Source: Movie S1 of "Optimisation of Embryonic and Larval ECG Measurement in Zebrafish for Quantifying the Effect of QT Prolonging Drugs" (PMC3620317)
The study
The authors set up electrocardiogram (ECG) recording from the body surface over the heart of zebrafish embryos and larvae, using a glass electrode, and test recording conditions and the effects of drugs on the heart.

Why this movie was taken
It belongs to the checks on whether movement of the heart or body muscle could distort the ECG signal. Blebbistatin was one of the compounds tested for this. The movie shows a wild-type (AB*) larva at 3 days post fertilisation, before and after 20 minutes in 15 µM blebbistatin. It appears to be transmitted-light colour video with no fluorescent marker, in a single view with the head to the left. The before and after parts seem to follow one another; the point of the switch is not stated. No clock or scale bar is visible in the first and last frames, and frame rate and scale are not given. Many frames are duplicates (about 392 of 1019 are distinct).

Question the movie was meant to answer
Does the movement of the heart differ between the untreated and the treated larva, and if so, how?

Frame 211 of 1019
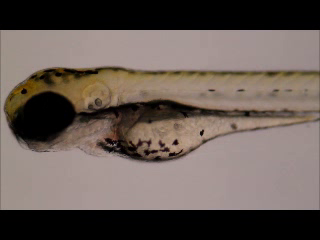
The heart of this 3-day-old larva lies beneath the throat, in a thin-walled pericardial sac between the jaw and the front of the yolk. At this age it has one atrium and one ventricle. In zebrafish generally, pacemaker cells at the venous inlet start each beat; excitation crosses the atrium, slows at the atrioventricular canal, then spreads through the ventricle, which ejects blood through the bulbus arteriosus toward the gills. In each cardiomyocyte the action potential admits calcium, which lets myosin pull on actin. Blebbistatin blocks that last step by holding myosin II in a weakly actin-bound state, so it should reduce movement while largely sparing the electrical signal. Larvae this young can tolerate a weakened circulation because oxygen reaches their tissues by diffusion through the skin.

The larva is untreated here: the opening card reads "Control 3dpf prior to drug treatment". It looks healthy, with a close-fitting pericardium without obvious oedema, two clear otoliths in the ear, and yolk left to feed it. Haemoglobin gives a reddish tint to blood near the heart's inflow, at the front edge of the yolk. The larva has only just come into view, so this first frame cannot yet show whether the chambers are beating.

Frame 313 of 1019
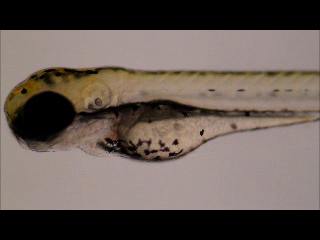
The untreated heart beats strongly and regularly, and its two chambers exchange blood on every beat. The patch against the front of the yolk, probably the atrium, stays reddish for most of each cycle and then briefly pales as it empties. As it pales, a fainter patch lower and further forward in the pericardial sac, where the ventricle should lie, darkens and reddens as it fills, with a lag of no more than about two frames. The patterns then reverse. About six beats pass in this interval, one every 17 frames, with no skipped beat.

This opposite filling is what orderly conduction produces: the atrium contracts first, and the delay at the atrioventricular canal lets the ventricle fill before it contracts. Because red cells make the contrast, the movie shows blood filling and leaving the chambers more clearly than it shows their walls.

The ear, trunk muscle blocks and pigment cells keep their positions, so the movement belongs to the heart and not to body twitches. The larva is probably anaesthetised or otherwise restrained.

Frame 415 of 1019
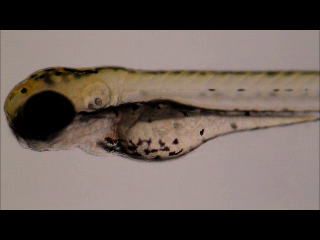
The untreated heart keeps its rhythm, with about six more beats at the same spacing of one every 17 frames. Each time, the blood-filled patch at the front of the yolk pales as the forward patch in the pericardial sac reddens, so atrium and ventricle remain coupled one to one. The steady interval means that the pacemaker at the venous inlet is firing regularly and that each impulse is getting through to the ventricle, since every atrial emptying is followed by a ventricular filling and emptying.

Venous blood reloads the atrium within each cycle: its reddish tint returns soon after it pales and persists until the next contraction. Blood does not pool progressively at the inlet and the pericardium does not swell, as expected when output keeps pace with venous return.

The eye, otoliths and trunk hold their places to within a small fraction of the eye's width, far too little to account for the cardiac signal. The heart therefore moves blood within an otherwise still larva.

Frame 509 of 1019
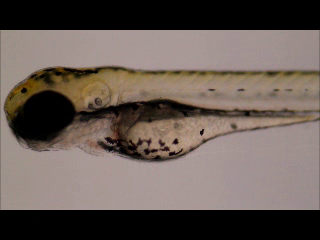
The untreated heart is still pumping at full strength, with another six or so beats and no weakening. Beat spacing stays at 17 frames, and the swing in blood at the atrium is as large as it was at the start. Atrium and ventricle still alternate: as the patch in front of the yolk pales, the fainter patch lower and further forward reddens, and then the reverse. A one-to-one, opposite-phase rhythm means that conduction through the atrioventricular canal is intact and that myosin force is sufficient in both chambers.

The ear, eye and trunk muscle show no matching rhythm, so the movement is confined to the heart. This matters for an ECG electrode resting on the skin over it: the only regular mechanical disturbance in the larva comes from the heart itself and repeats at exactly the frequency of the electrical signal, so filtering by frequency could not cleanly separate the two.

The pericardium remains close-fitting. Nothing suggests any loss of contraction yet.

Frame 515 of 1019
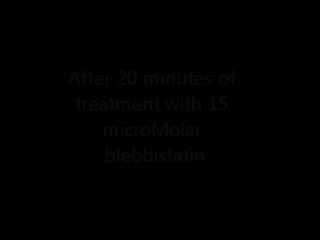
The larva is out of view here: a title card, "After 20 minutes of treatment with 15 microMolar blebbistatin", stands in for the exposure. This places the switch, so everything up to frame 509 is the untreated larva, and its regular, alternating atrial and ventricular beat is the baseline for comparison.

During the unseen 20 minutes, the drug probably entered through the thin skin and reached the cardiomyocytes by diffusion and circulating blood. There it should hold myosin heads with ADP and phosphate still bound, slowing phosphate release and so the power stroke. Calcium could still rise with each action potential while the chamber walls shorten little or not at all.

If so, the treated heart should show weaker or absent wall movement and less shifting of blood between chambers. Stillness alone would not separate blocked contraction from failed pacemaking; that needs the ECG.

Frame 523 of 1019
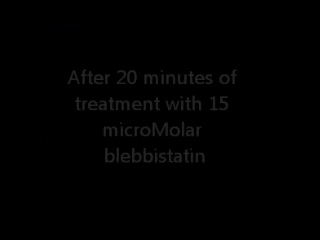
The larva and its heart remain out of view while the title card fades in, so nothing here shows how the heart responded to blebbistatin. The 20-minute exposure is skipped rather than filmed, and the onset of the drug's effect is lost with it: whether the beat weakened gradually or stopped abruptly, and whether atrium and ventricle were affected together, cannot be learned from this movie.

What follows can therefore only be compared as an end state with the untreated baseline. The most useful comparison will be whether blood at the inflow and in the chambers still shifts, and whether the pericardium and body stay as they were. A change confined to the heart would fit reduced myosin force in the cardiomyocytes, though a single larva filmed before and after cannot by itself exclude effects of time or handling.

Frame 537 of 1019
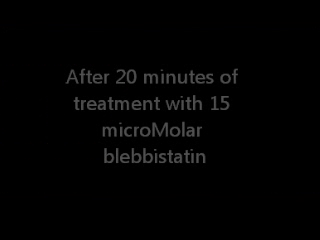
The larva is still hidden behind the title card, so this interval adds nothing about how its heart responded to blebbistatin. The untreated baseline stands, and the treated heart has yet to be seen.

One point bears on the comparison to come. Blebbistatin also inhibits skeletal-muscle and non-muscle myosin II, and in 6-day zebrafish larvae it weakened the escape bend as well as the heartbeat (PMC4886532), so it may also weaken this larva's trunk and jaw muscles. Because the body was already still before treatment, continued stillness of the trunk would not show whether the drug reached those muscles. The heart is the only place where a loss of movement could be informative, and there the baseline is strong: a regular beat in which atrium and ventricle filled in turn.

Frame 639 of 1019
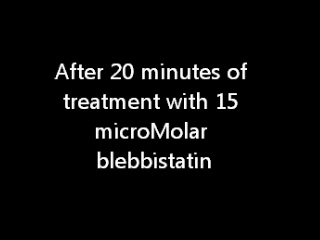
The larva and its heart stay out of view behind the title card throughout this interval, so it gives no evidence of a response to blebbistatin. The card stands for 20 minutes of real exposure, but its time on screen says nothing about how fast the drug acts.

When the larva returns, the heart need not be simply beating or stopped. Inhibition of myosin II is graded in other muscle preparations, so partial block would probably leave rhythmic but shallower wall movement, while near-complete block could leave the chambers relaxed and still even if action potentials continue. The atrium and ventricle, which use different myosin heavy chains in zebrafish, might also lose movement to different degrees. None of these outcomes can be favoured yet.

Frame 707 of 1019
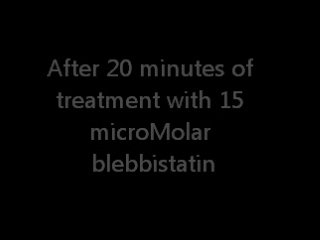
The larva's heart is still unseen as the title card fades out, so this interval gives no evidence of how it responded to blebbistatin. The treated larva should appear next, and the comparison remains one between two states 20 minutes apart.

One further point affects how the treated heart should be read. In other preparations, blue light degrades blebbistatin and can produce toxic by-products, so bright illumination could either weaken the block of myosin II or harm cardiomyocytes independently of it. If the heart comes back still, with its blood unshifting, close-fitting pericardium and clear tissues would favour a relaxed, non-contracting muscle over a dying larva. Opaque tissue or marked swelling would point toward damage. Even then, the movie could show only whether the heart moves, not whether its cells still fire action potentials.

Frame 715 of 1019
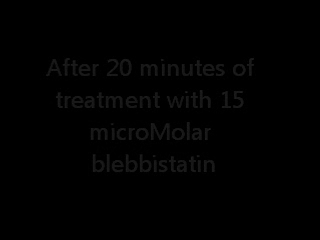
The larva and its heart are still out of view as the last of the title card fades, so this interval shows no response to blebbistatin, and the untreated baseline remains the only cardiac state seen so far.

When the treated heart appears, the blood will be the best guide. In the untreated larva, the reddish patch at the atrium emptied and refilled every 17 frames, with the ventricle in the opposite phase. If inhibited myosin leaves the chamber walls slack, red cells would probably stop being driven onward and could settle or collect at the inflow, so a steady reddish patch there would fit lost pumping. A patch that still varies in rhythm would suggest remaining contraction, and its size, spacing and chamber order would show whether force, rate or conduction had changed.

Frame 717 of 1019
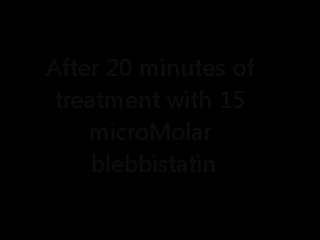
The larva and its heart remain hidden while the last trace of the title card fades, so this interval shows nothing of how the heart responded to blebbistatin. The untreated baseline is unchanged, and whether 15 µM was enough to weaken or stop the beat in this larva is still open.

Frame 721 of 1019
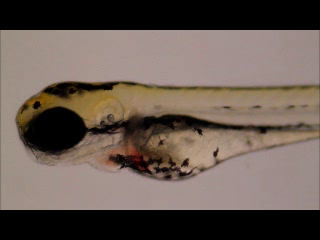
The treated larva is now in view, and blood is concentrated at its heart's inflow: a vivid red patch lies among the pigment cells at the front of the yolk, with a paler reddish area further forward in the pericardial sac, probably in the heart chambers. Red cells would collect like this if blebbistatin had weakened the myosin power stroke, so that the walls no longer drove venous blood onward. However, a filled atrium caught between beats could look similar, and lighting or a changed pose could affect the tint. One still cannot show whether the chambers move.

The tissues favour a living larva over a dying one. The head and trunk remain clear, the otoliths are distinct, and the pericardium bulges only gently, without marked oedema. Any loss of pumping is therefore unlikely to reflect gross tissue damage, though whether the cardiomyocytes still fire action potentials cannot be seen. The next test is whether the red patch stays fixed.

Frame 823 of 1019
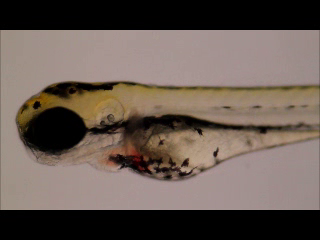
The treated heart has lost its visible beat: blood no longer shifts between atrium and ventricle. The vivid red patch among the pigment cells at the front of the yolk, and the paler area further forward in the pericardial sac, keep the same outline through a span in which the untreated heart would have beaten about six times. Any variation at the heart in the range of the former beat is about an eighth of the untreated swing and no larger than that over the ear, where nothing pumps. A filled atrium caught between beats can therefore be set aside, since a contracting one would have paled repeatedly.

Red cells held in slack chambers would fit blebbistatin weakening the myosin power stroke. In 6-day zebrafish larvae at 20 µM, the drug left the pulse rate almost unchanged while contraction and blood flow fell drastically within an hour (PMC4886532). A very shallow beat could still be hidden here. The tissues remain clear and the pericardium does not swell further, so gross deterioration is not evident. Whether action potentials continue without contraction remains unseen.

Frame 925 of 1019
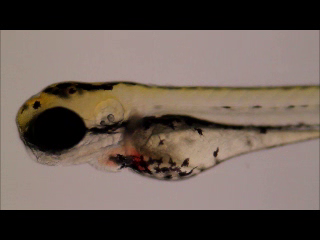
The treated heart stays effectively still, with no sign that its beat is recovering. The dense red cells at the inflow and the paler blood further forward in the pericardial sac keep the same outlines throughout, with no rhythm at the former beat rate, or faster or slower, beyond the variation elsewhere in the larva. Another six beats' worth of time therefore passes without an emptying, which strengthens the case for slack, blood-filled chambers. Sustained inhibition of myosin II by blebbistatin probably explains this, although very shallow beats cannot be excluded.

The only local movement is slight, slow and irregular: a blurred fold between the ear and the yolk, probably the near pectoral fin, shifts a little and returns. It has no beat-like timing and the blood does not move with it.

Illumination has not visibly reversed the block. The tissues also remain clear and the pericardium does not swell further, so there is no gross sign of damage. If the cardiomyocytes are still firing, this is the state the ECG test needs: electrical activity with little wall movement to distort it. The movie supports only the second half of that.

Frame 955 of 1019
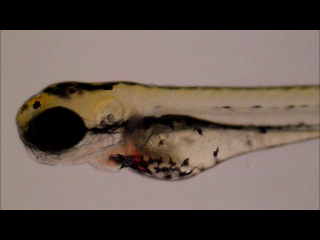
The treated heart stays effectively still, with no visible beat returning. The red cells at the inflow and the paler blood further forward in the pericardial sac hold the same outlines even at closely spaced moments, which were close enough to resolve every beat of the untreated heart. A strong beat missed between samples is therefore not a realistic explanation, though very shallow wall movement could still go unseen.

Blood remaining in both areas also hints at how the heart is held. A heart stopped in contracture, as from calcium overload or loss of ATP, would tend to squeeze its chambers empty. The paler forward blood lies roughly where the ventricle filled before treatment, so its constant presence fits a relaxed wall; the denser patch against the yolk may partly be venous blood outside the atrium and says less. Relaxation is what blebbistatin should produce, since it keeps myosin heads weakly attached to actin, although the chamber walls are not resolved well enough to be sure. Failed pacemaking could also leave a relaxed, filled heart, so only the ECG can tell the two apart.

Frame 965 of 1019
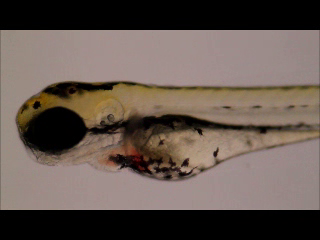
The treated heart shows no visible beat over this short interval. The red cells at the inflow and the paler blood in the pericardial sac stay in place. The whole picture is dimming slightly, and the heart darkens only along with the head, around the eye and ear, where no pumping occurs, so this is no evidence of filling or emptying. In the untreated larva, by contrast, blood swung rhythmically between atrium and ventricle while the rest of the body stayed steady. The interval is shorter than one untreated beat, so it adds weight only as part of the longer stillness before it.

This continues to fit myosin heads held by blebbistatin before their power stroke, leaving too little force to move the chamber walls visibly. A very shallow beat could still be hidden, and stillness does not show whether the cardiomyocytes are firing. The jaw, otoliths and trunk also stay put, so neither heart nor body movement would visibly disturb an ECG electrode here.

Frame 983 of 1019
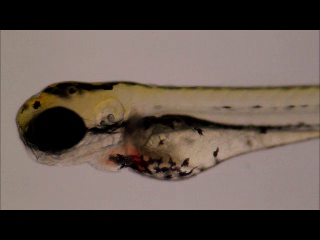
The treated heart remains without a visible beat: the red cells at the inflow and the paler blood in the pericardial sac keep their places and outlines, and they darken only in step with the ear and brain as the picture dims. About one untreated beat's worth of time passes here without the atrium paling or the ventricle filling. Sustained block of the myosin power stroke by blebbistatin remains the likeliest cause.

The head and trunk stay clear and the pericardium does not swell, even though circulation has probably almost stopped. That is plausible at this age: in other work, zebrafish embryos survive for several days without circulation (PMC7554775), and *silent heart* mutants, which lack cardiac troponin T and never beat, live on oxygen diffusing through the skin. Whether this heart still fires action potentials remains unseen.

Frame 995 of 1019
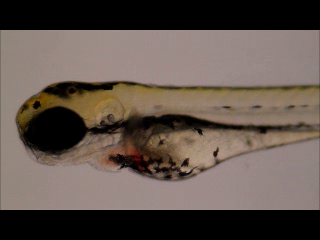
The treated heart still shows no visible beat. The red cells at the inflow and the paler blood further forward in the pericardial sac keep their outlines, and the faint darkening is shared with the head as the picture dims, so it does not indicate filling or emptying. Blebbistatin holding myosin before its power stroke remains the likeliest cause, though a very shallow beat could be missed.

The densest red cells lie against the front of the yolk and may be venous blood held up at the inlet as well as blood inside the atrium. Stalled venous return would itself fit a pump that no longer draws blood onward. The jaw and trunk also stay still and the pericardium does not swell, but whether the cardiomyocytes keep firing remains a question for the ECG.

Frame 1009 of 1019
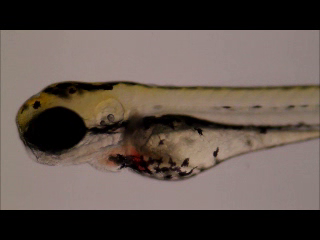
The treated heart shows no visible beat up to this point, almost the end of the movie. The red cells against the front of the yolk and the paler blood further forward in the pericardial sac hold their outlines, and the faint darkening also occurs around the ear and jaw, so it does not indicate filling or emptying.

As an answer to the movie's question, a regular beat every 17 frames, with atrium and ventricle filling in turn, gave way to blood that stays put, which fits blebbistatin keeping cardiac myosin from its power stroke. The contrast is strong: even a beat about a fifth as vigorous as the untreated one should have shown in the treated part, although a weaker one could persist. The larva was also its own only control: if it was anaesthetised, a further 20 minutes of anaesthetic could have depressed the heart too, and no solvent-only larva is shown. In the companion movies, larvae filmed after 20 and 30 minutes in other drugs still beat visibly, which makes time and handling alone a less likely cause. The clear head and close-fitting pericardium argue against gross damage, while continued firing remains for the ECG to show.

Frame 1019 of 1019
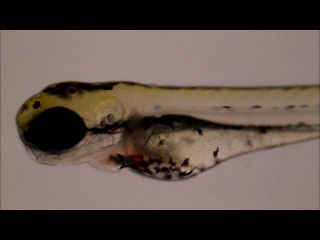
The treated heart ends the movie without a visible beat or any recovery. The red cells against the front of the yolk and the paler blood further forward in the pericardial sac keep their outlines, and the last slight darkening is shared with the ear as the picture dims. This adds no new event, but it is what continued block of the myosin power stroke by blebbistatin would produce.

The strongly pumping heart of the untreated larva has no counterpart here, but the chamber walls are poorly resolved, so the movie shows the loss of visible pumping and not proven arrest. The pericardium remains close-fitting and the head clear to the end, so the larva shows no gross damage. Whether excitation still crosses this heart, uncoupled from contraction, is left to the ECG.

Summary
In a 3-day zebrafish larva, pacemaker cells at the venous inlet normally start each beat, and excitation crosses the atrium and then the ventricle. Calcium entering each cardiomyocyte lets myosin pull on actin, so blood moves onward. Blebbistatin should block the myosin step while largely sparing the electrical one.

In the untreated larva (frames 211–509, after a card marking it as the control), the heart beat strongly and regularly, about once every 17 frames. The blood-filled patch at the front of the yolk, probably the atrium, paled as it emptied, while the ventricle further forward reddened as it filled, one to one and without a missed beat. The body stayed still. A title card (up to 717) replaces the 20-minute exposure, so the onset of the drug's effect was not seen. In the treated larva (721–1019), dense red cells lay against the front of the yolk and paler blood further forward in the pericardial sac. Neither showed any beat, as expected if weakened myosin no longer drove blood onward. The head stayed clear and the pericardium close-fitting, without gross damage.

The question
Yes, heart movement differs clearly. The untreated heart emptied and refilled about 17 times (compare 255, atrium pale, with 263, atrium refilled), whereas the treated heart showed no rhythmic change larger than that over the ear or yolk (721–1019). A beat about a fifth as strong as the untreated one should have been visible, so pumping was greatly reduced or absent; a weaker beat cannot be excluded. In other work, 20 µM blebbistatin cut contraction and blood flow in 6-day larvae within an hour with little change in pulse rate (PMC4886532). The treated rate cannot be read here, and the playback speed is not given, so beats per minute are uncertain. One larva without a solvent control cannot firmly assign the cause to the drug, but hearts in two companion movies still beat visibly after 20 and 30 minutes in other drugs, so time and handling alone are less likely. Whether action potentials continued cannot be seen.

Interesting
1. Red cells are denser and more widespread at the heart after treatment (211 versus 955); the strongly reddened area is more than twice as large. Venous blood may be stalling at the inflow as forward pumping fails. Moderate confidence, because the pose also changed. Tracking labelled red cells in vein, atrium and ventricle during exposure and washout would test this.

2. Pigment on top of the head looks broader and more continuous after treatment, and some yolk melanophores look more branched. Melanosomes may have dispersed, through light, stress or a drug effect on the actin cytoskeleton. Low confidence, because the larva may have rolled. Imaging the same melanophores in a fixed pose, with solvent controls and matched lighting, would test this.

3. The pericardium shows no marked swelling despite apparently stalled blood. Fluid balance may withstand short-term pump failure, with oedema needing longer. Moderate confidence in the observation, low in the explanation. Measuring pericardial area over hours, alongside *silent heart* mutants, would test it.

